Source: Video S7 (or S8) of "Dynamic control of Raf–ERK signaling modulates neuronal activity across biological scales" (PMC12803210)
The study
The authors build opto-miniRaf, a two-part light-controlled tool (CRY2-Raf1 fragment plus membrane-anchored CIBN-EGFP) meant to switch on Raf-MEK-ERK signalling with blue light, and test what ERK signalling does to activity in neurons.

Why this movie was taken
It belongs to a before/after pair on primary rat cortical neurons at 13 days in vitro, carrying opto-miniRaf and the calcium sensor jRCaMP1a (red, brighter when calcium rises). S7 is the recording before treatment; S8 is after 5 min with 1 µM K252a (a Trk receptor inhibitor) and blue light (10 mW/cm²), kept on throughout. Single panel, widefield epifluorescence, 10× objective; EGFP is not shown. Methods give 4 frames per second; the printed clock, apparently min:s, runs from 00:00 to 12:27, which does not obviously match 1200 frames at that rate. Scale bar 100 µm.

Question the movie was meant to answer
What spontaneous calcium activity do the neurons show over time, in individual cells and across the field, for comparison between the two conditions?

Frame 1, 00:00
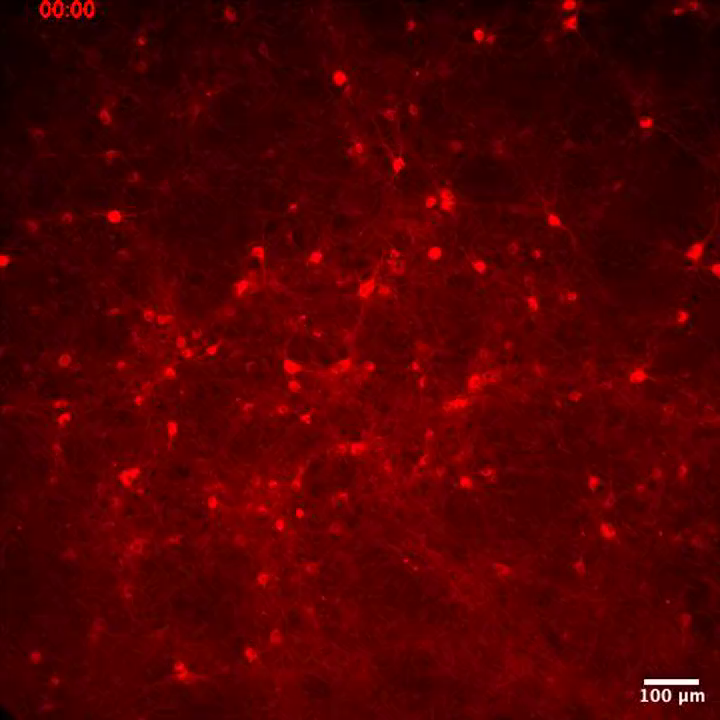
These cortical neurons have had 13 days in culture to grow dendrites and axons and wire themselves into a synaptic network. In cultures of this age, glutamatergic synapses commonly recruit many cells into spontaneous bursts, with GABAergic interneurons restraining them. Each spike opens voltage-gated calcium channels, and NMDA receptors add synaptic calcium; jRCaMP1a brightens as it binds that calcium and dims over a second or so as pumps and exchangers clear it, so it reports firing indirectly and smoothed.

The pair of recordings asks whether ERK activity changes this firing. Blue light drives CRY2-Raf1 onto membrane CIBN, where Raf should start the MEK-ERK cascade, while K252a blocks Trk receptors, the BDNF-responsive route into the same pathway. Nothing in the frame shows which condition this is, but the paper's other seven movie files include one of the same field, numbered last among them, so by file order this is probably S8, with K252a and blue light on.

Many scattered somata, some with tapering dendrites, stand out above a diffuse mesh of neurites blurred by out-of-focus signal, so the sensor is expressed in a dense, apparently intact network. The cells differ widely in brightness, but one frame cannot separate high calcium from high expression; saturated-looking somata may simply carry more sensor. Whether the network is between bursts or within one must come from change over time.

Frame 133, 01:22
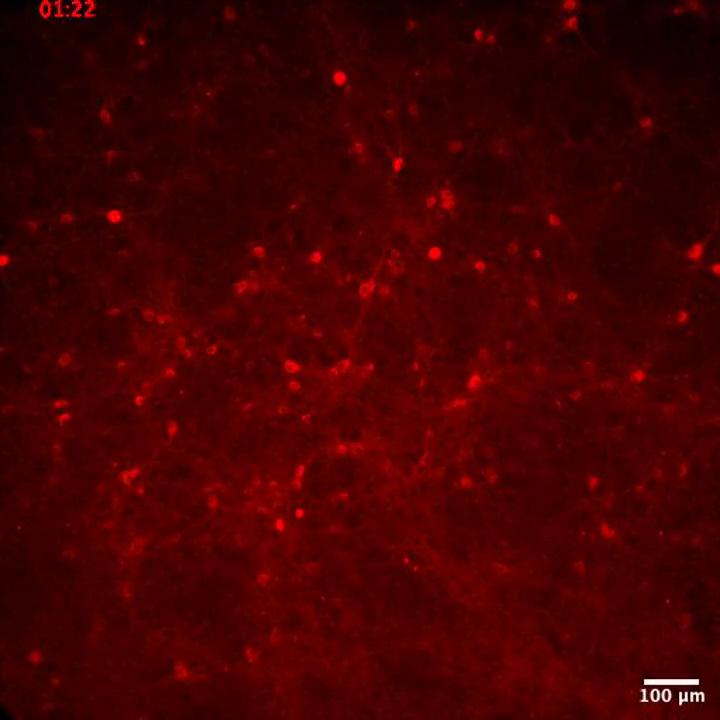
The neurons' calcium rises and falls together, as expected of a synaptically coupled network that bursts. The bright state at 00:00 drains in uneven steps to a low between about 00:16 and 00:30, so the recording probably opens during a burst. Activity then rebuilds to a strong burst at 00:52, when the neurite signal climbs about 14% above its recent baseline and most somata brighten. Further bursts near 00:59 and 01:05 arrive before that calcium has cleared, and the field is low again from 01:11 to 01:22. Shared excitatory input probably recruits the cells, and extrusion clears the load once the volleys stop. The repeated recoveries rule out bleaching as the whole explanation.

Not all activity is collective: at 01:17 one neuron right of centre brightens sharply for a few seconds while the mesh stays flat. The swing during bursts also differs widely between cells, which argues against lamp flicker. Many neurons, including several with tapering dendrites, dim to rings around a darker centre, consistent with sensor excluded from the nucleus. A few compact round cells barely change, but their cores sit at the top of the display range, so clipping could hide responses; they may also be silent, calcium-loaded or unhealthy.

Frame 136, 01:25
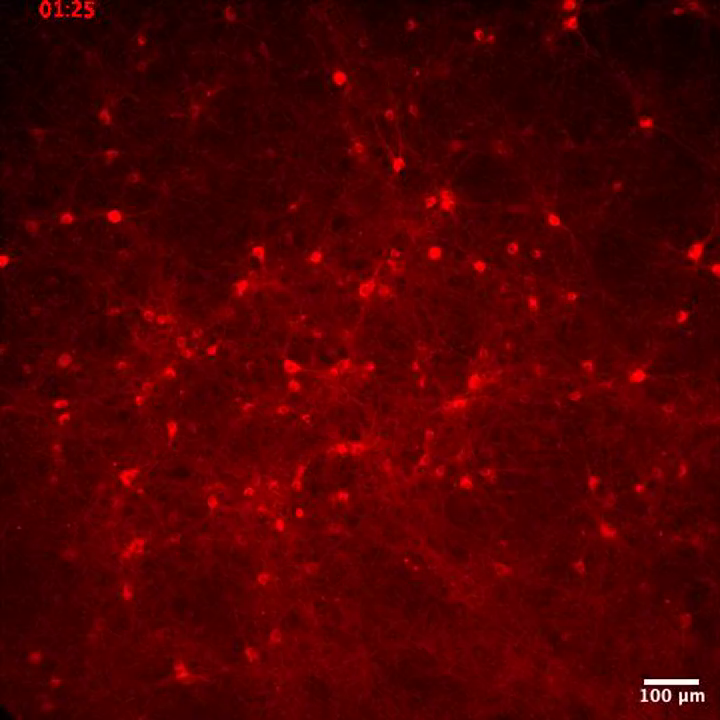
The network fires another burst: within about 3 s on the printed clock, neurons across the whole field go from low calcium to high. No wavefront crosses the culture at this sampling, as expected if synaptic excitation recruits the cells faster than the sensor and frame rate can resolve.

The compartments do not keep the same time. By 01:24 the neurite mesh and many somata have brightened, but by 01:25 the mesh is already fading slightly while several somata keep rising, and a few that were still dim at 01:24 light up only now. Thin neurites, with their high surface-to-volume ratio, generally load and clear calcium faster than cell bodies, which probably explains much of the lag. The latest somata may also have been recruited later or fired longer.

The compact round cells again hardly join in. Tapering dendrites on responding neurons stand out more clearly, consistent with calcium entering dendrites as well as somata.

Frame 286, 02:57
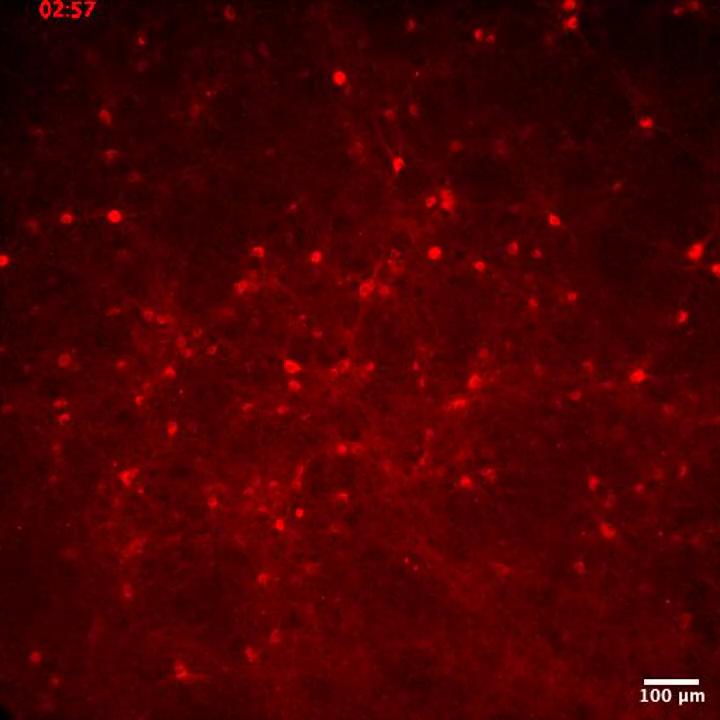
The network bursts again and again over these 90 s. After the 01:25 burst has decayed, calcium jumps in neurites and somata across the field at 01:30, more weakly at 01:49, very strongly at 02:02, and again at 02:24 and 02:51. The 02:02 burst matches 01:24 to 01:25 in size, raising the neurites about 14% with more than three quarters of the sampled cells brightening, and its tail is renewed by smaller rises until 02:11. Synaptic recruitment followed by extrusion explains the sawtooth, and each full recovery again argues against simple bleaching.

Some cells keep their own time. From 01:52 one neuron right of centre and below the midline is bright for about 5 s beside a neighbour that is not, while the mesh is quiet, probably because it fired alone or in a small group. Between 02:32 and 02:46 the right soma of a touching pair below centre stays raised although the neurites are mostly near baseline, suggesting sustained firing or slow clearance.

At 02:57 many somata are still brighter than before the burst while the neurites have nearly settled, so this frame catches the decay of the 02:51 event.

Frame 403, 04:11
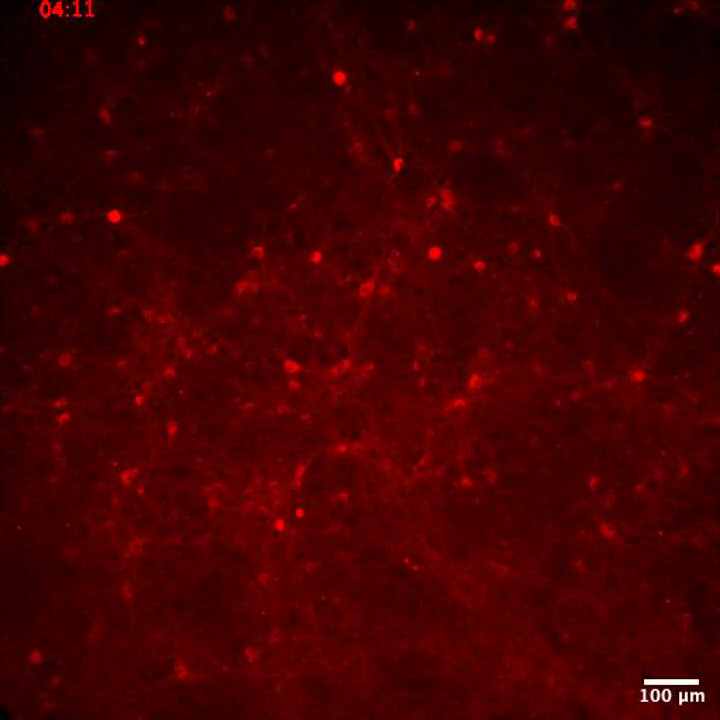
The network keeps bursting, with full collective rises at 03:01 and 03:40 and a weaker one at 04:01. At 03:01 and 03:40 the neurites climb about 11% within little more than a second and roughly 60% of the sampled cells brighten; by 03:12 and again by 03:55 most of that calcium has been cleared. The 03:40 burst is partly renewed near 03:46, and after 04:01 the network falls to a low state at 04:11.

Between these bursts a smaller group fires. At 03:20 the central neuron with the long process, the right soma of the touching pair below centre and a round soma right of centre brighten together, while the round cell's elongated neighbour and other strong burst responders stay near baseline. The central neuron then holds its calcium high for about 7 s. Cells that light together with so little help from the rest of the field probably share input or synapses, though contact cannot be seen. At 03:52 the round soma jumps by itself, so members of the group also fire separately.

The compact round cells remain nearly constant, at or near the display ceiling.

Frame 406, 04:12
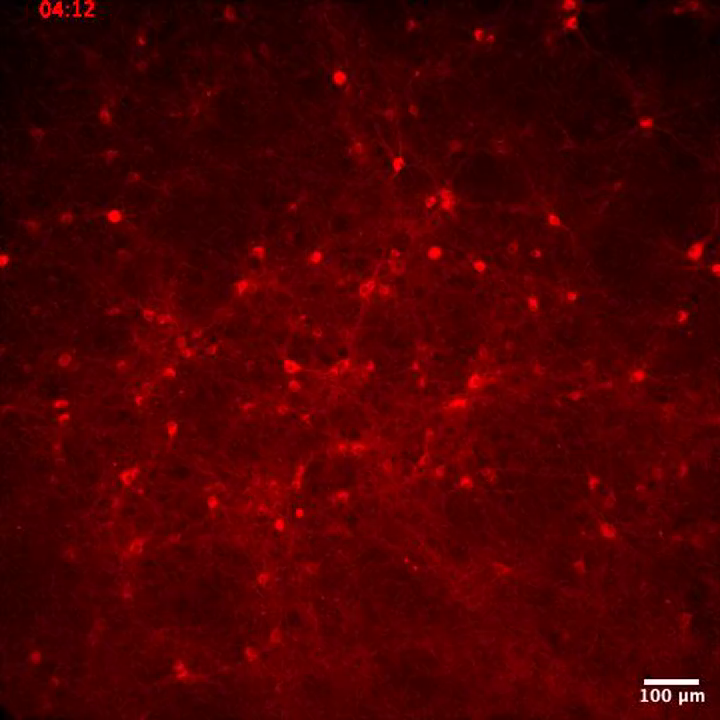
The network fires again: in about 1 s on the printed clock, calcium climbs from the low state at 04:11 in neurites and many somata across the field, the neurites by about 11%. As at 01:25, no wavefront is resolved, which fits fast recruitment through recurrent excitatory synapses.

Neurites and most responding somata rise together at this sampling, so it cannot show which led, or whether calcium has peaked. Recruitment is uneven. A soma right of centre and one at lower left go from faint to bright, and central neurons and their processes gain contrast, whereas some other cells change little; in the touching pair below centre the right soma brightens strongly and the left one at first hardly at all. The unevenness probably reflects differences in synaptic drive, spike number or sensor level, and it makes a lamp change unlikely. Several responders keep a darker centre, so their signal still comes mainly from cytoplasm around the nucleus. The compact round cells stay nearly constant, though their clipped cores would hide a modest rise.

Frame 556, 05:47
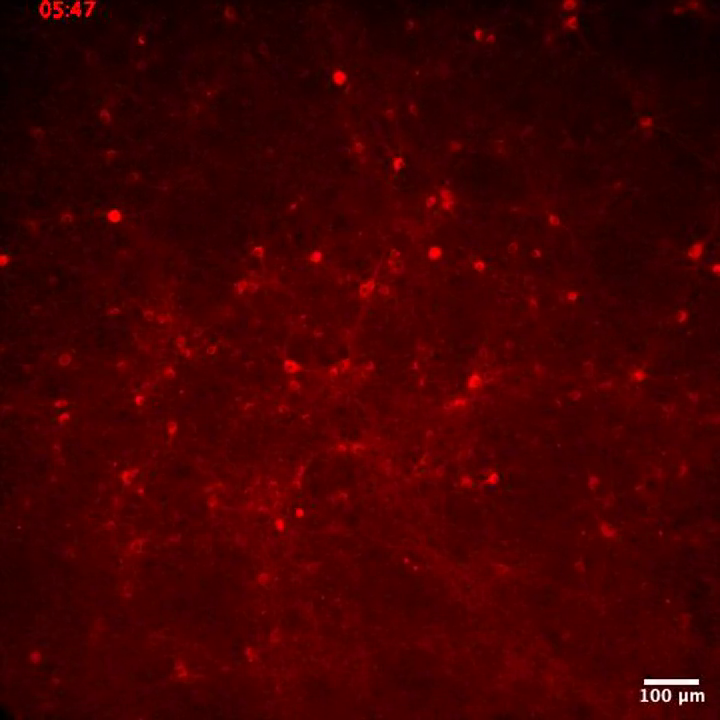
The network fires a second, larger burst only about 10 s after 04:12, then quietens and bursts once more before returning to low calcium. First, at 04:17 to 04:19, the central neuron with the long process, the round soma right of centre and the right soma of the touching pair brighten together while the previous burst's main responders are still fading. At 04:22 the whole field follows, with neurites up about 13% and nearly three quarters of the sampled cells brightening. Whether the small group helped to trigger this burst or merely fired before it, one case cannot say. Calcium is cleared by about 04:32, rises modestly near 04:57 and more strongly at 05:14, and decays again. Synaptic recruitment and calcium extrusion still explain these cycles best.

Around 05:27 to 05:30 the central neuron, the round soma and both cells of the pair fire again with only a small change in the mesh. At 05:46 one neuron right of centre and below the midline goes from dim to bright while the mesh is quiet and its immediate neighbour does not brighten. It probably fired on its own, through intrinsic excitability or local input too weak to recruit the network, although a non-spiking calcium rise cannot be excluded.

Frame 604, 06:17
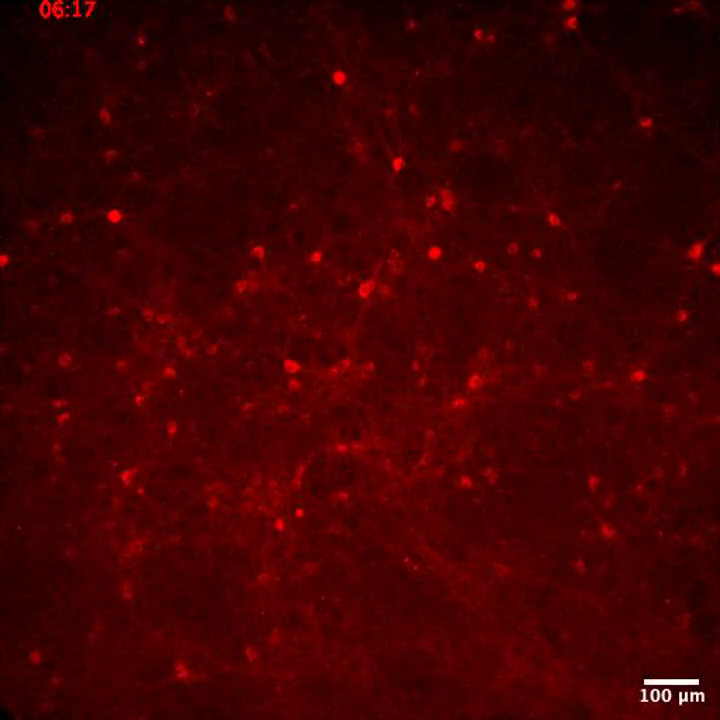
The network fires three collective bursts in these 30 s, at 05:51, 05:59 and 06:06, the first and last raising the neurites about 12% and recruiting around 60% of the sampled cells. Closely spaced bursts such as these imply that excitation can rebuild within several seconds of the last volley, while calcium is still being cleared from many somata.

The neuron that lit up alone at 05:46 to 05:47 loses its calcium gradually and is back near its resting level by about 05:55; it goes on fading straight through the 05:51 burst instead of joining it. That strengthens the case for local firing followed by extrusion and makes a lasting calcium overload unlikely.

Around 06:12 the central neuron with the long process, the round soma right of centre and the right soma of the touching pair brighten together after the collective rise has subsided, and the central neuron stays relatively bright at 06:17 as the mesh sinks. The same cells grouped in this way at 03:20 and 04:17, so shared input or mutual synapses are more likely than coincidence; extra spikes or slow clearance could prolong the central cell's signal.

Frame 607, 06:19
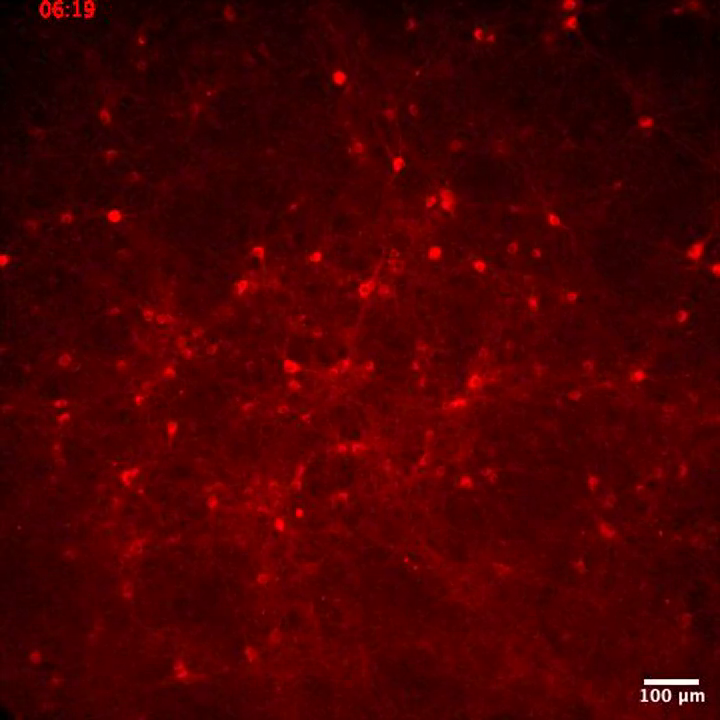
The network enters another collective calcium rise: within about 2 s on the printed clock, neurites and many somata brighten together across the field, most clearly through the centre and lower left. Recurrent excitation probably recruits them, as in the earlier bursts. The neurites gain about 11%, as at 04:12, so this is a full burst, and it shows neither an origin nor a neurite lead.

Recruitment is again selective. A soma left of and above centre goes from dim to bright, as do a tapered neuron at left and several rim-like somata lower down, while others barely change. The central neuron with the long process, already bright at 06:17, does not gain; its soma even looks slightly dimmer, with a clearer dark nucleus, as its neighbour brightens. It may still be clearing its earlier calcium load, and spike adaptation after that firing could have kept it from joining strongly. The compact round cells stay constant.

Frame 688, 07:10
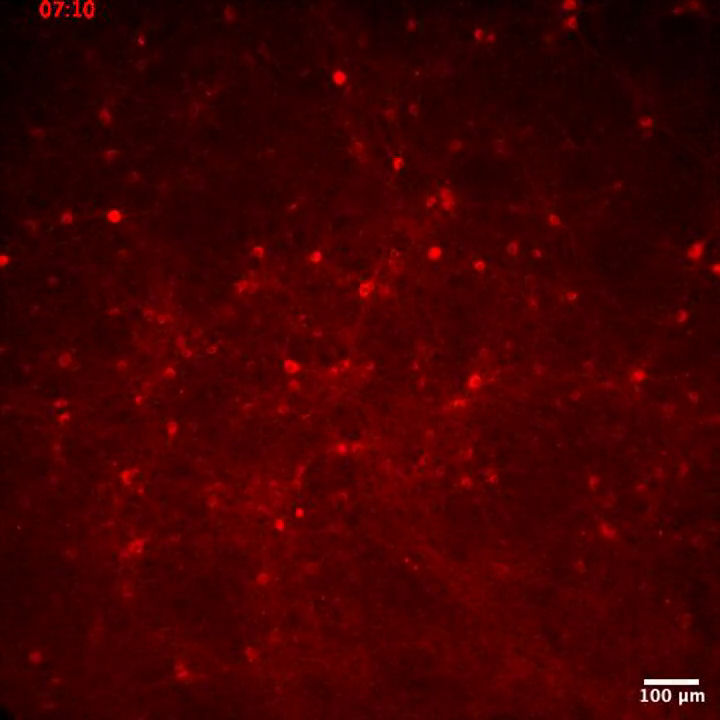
The network clears the 06:19 burst, gives one weak echo at 06:25, and then stays without a collective rise until 07:10. Small groups and single cells fill the gap, so the network's silence reflects failure to recruit rather than a lack of firing.

In the touching pair below centre, the left soma stands out alone at 06:27 and 07:10 and the right one alone at 06:36, while both brighten around 06:49. Each cell therefore has its own drive, with occasional shared input. Right of centre, the round soma fades with the burst, then rises again at 06:30 and stays bright while its elongated neighbour remains low, so renewed firing explains it better than slow clearance of the earlier load.

At 07:02 the neuron below the midline that fired alone at 05:46 brightens again, and at 07:05 the central neuron with the long process follows sharply and stays bright for about 5 s, starting to dim at 07:10. Both events occur against an almost flat neurite mesh. The compact round cells remain steady.

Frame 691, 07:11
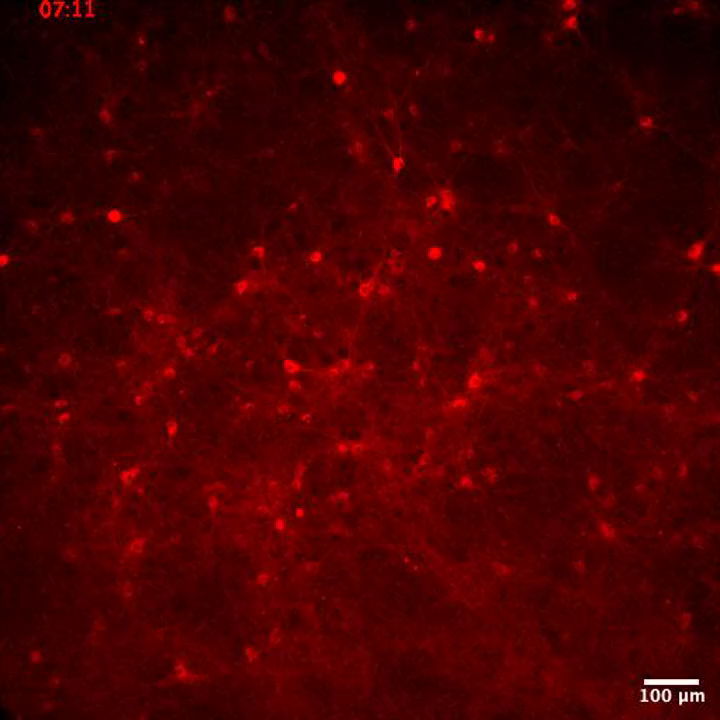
The network fires another collective burst: within about 1 s on the printed clock, the neurites climb about 12% from their low state across the field, most clearly through the centre and lower left, and many somata rise with them. Some cells, such as a soma right of centre, have only begun to brighten, so the frame catches the burst while part of the network is still loading calcium. Synaptic input and spikes may load thin processes before those larger cell bodies, but later recruitment of the same cells would look identical.

Other neurons have already joined. A soma left of and above centre brightens, as does one at lower left, and the elongated cell right of centre regains signal. Its round neighbour, bright since 06:30, does not gain, and neither does the central neuron with the long process, as at 06:19; both may still carry earlier calcium or be adapted. The compact round cells stay steady.

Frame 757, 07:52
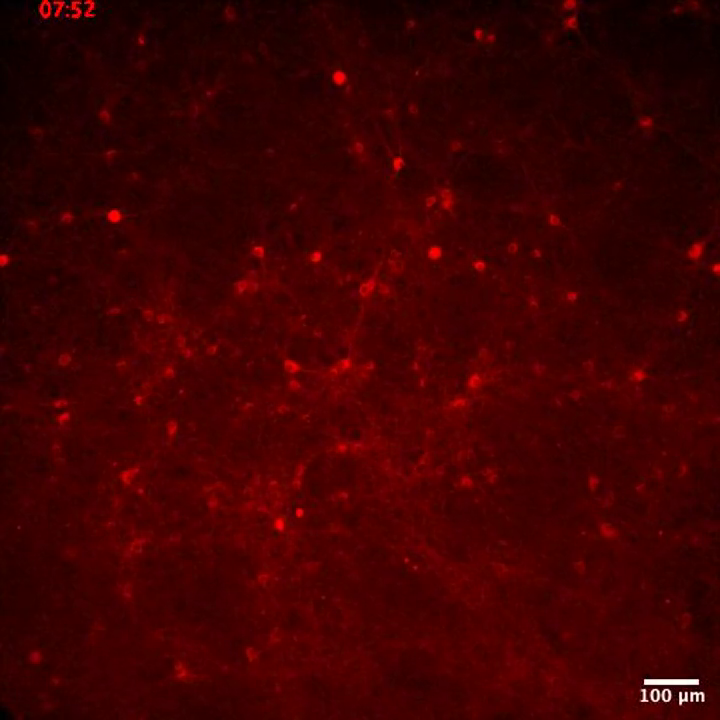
The network completes the 07:11 burst and then returns to a low state. By 07:12 somata that had only begun to brighten, including the strong responder right of centre and the elongated cell, are at their brightest while the neurites already fade, so 07:11 was a full burst with part of its somatic phase about a second behind. Most of the calcium is cleared by 07:25, when a weak collective rise appears, and the field is low from about 07:31.

The left soma of the touching pair fires repeatedly from about 07:22 to 07:37 while its partner stays dark, so the two are not obligatorily coupled. At 07:45, however, both light together with the central neuron and the round soma right of centre, whereas the elongated neighbour and the strong responder do not change. The neurites gain only about 3%. This is again the small group that fires between bursts, probably through shared synaptic input that does not recruit the wider network. These cells have faded by 07:52, consistent with a brief event followed by extrusion. The compact round cells remain steady.

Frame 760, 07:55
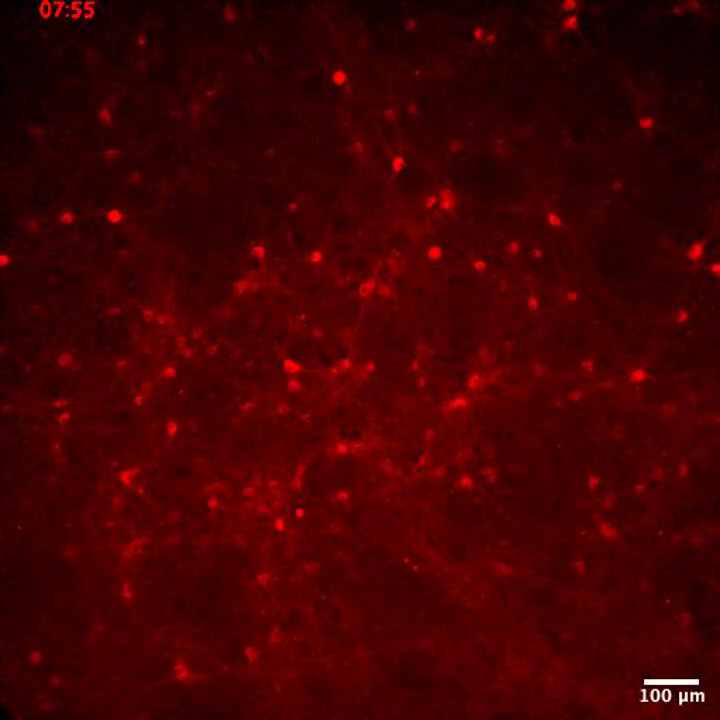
The network fires another collective burst, its calcium climbing from the low state at 07:52 within 2 to 3 s on the printed clock, with no resolved wavefront. By 07:54 neurites and most responding somata have brightened together, and a soma right of centre has already gone from faint to bright. By 07:55 the mesh gains no further and slightly fades in places, while several somata are still rising, including a pair above centre, one at far left and a process-bearing neuron at right. Neurites thus peak earlier, as at 01:25, but no earlier onset is resolved; faster clearance in thin processes, or later recruitment and longer firing of those cells, could explain it.

In the touching pair below centre the right soma brightens a little at 07:54, whereas the left one rises strongly only by 07:55, so the burst probably drives the two cells unequally. The central neuron with the long process again gains little and its process fades by 07:55, consistent with weak recruitment or adaptation. The compact round cells stay steady.

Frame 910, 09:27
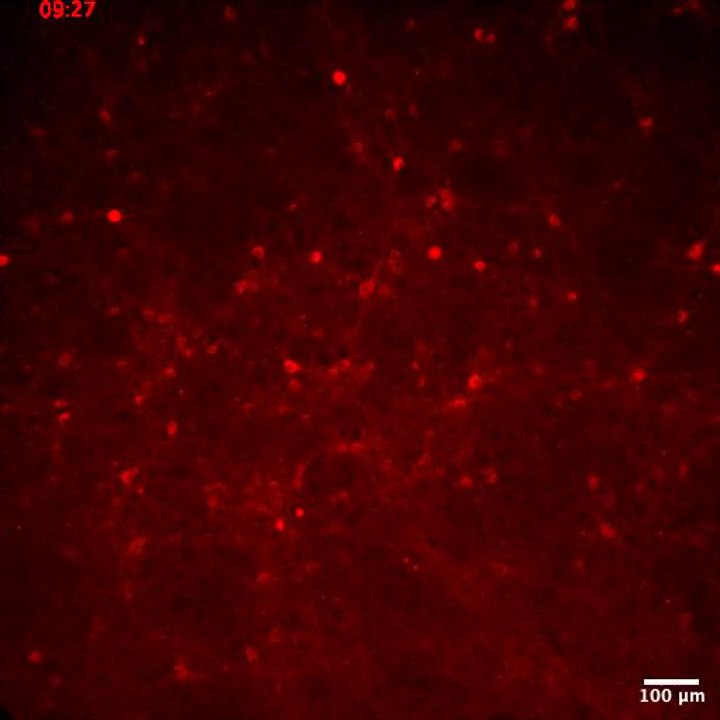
The network clears the 07:55 burst and fires two more of similar size, at 08:09 and 08:29, before weaker rises near 08:45 and 09:22 and a low state at 09:27. At 08:09 neurites gain about 9% and more than half of the sampled cells brighten, so the network can burst again about 15 s after the last volley.

Two sets of cells separate clearly here. At 08:25 the central neuron with the long process and the right soma of the touching pair brighten sharply, beside an already bright round soma, while the elongated neighbour and the strong responder right of centre stay dark. At 08:29 to 08:30 the burst lights the elongated cell and strong responder, and the central neuron dims. At 09:01 the first group fires again without the second. Bursts and small-group events therefore probably draw on different synaptic drive. Because the central neuron can brighten strongly, saturation does not explain its small gain during bursts; weak recruitment or adaptation is more likely.

The neuron below the midline that fired alone at 05:46 does so again at 08:21 and 09:16. Repeated recovery to bright states shows that bleaching cannot explain most of the dimming between events.

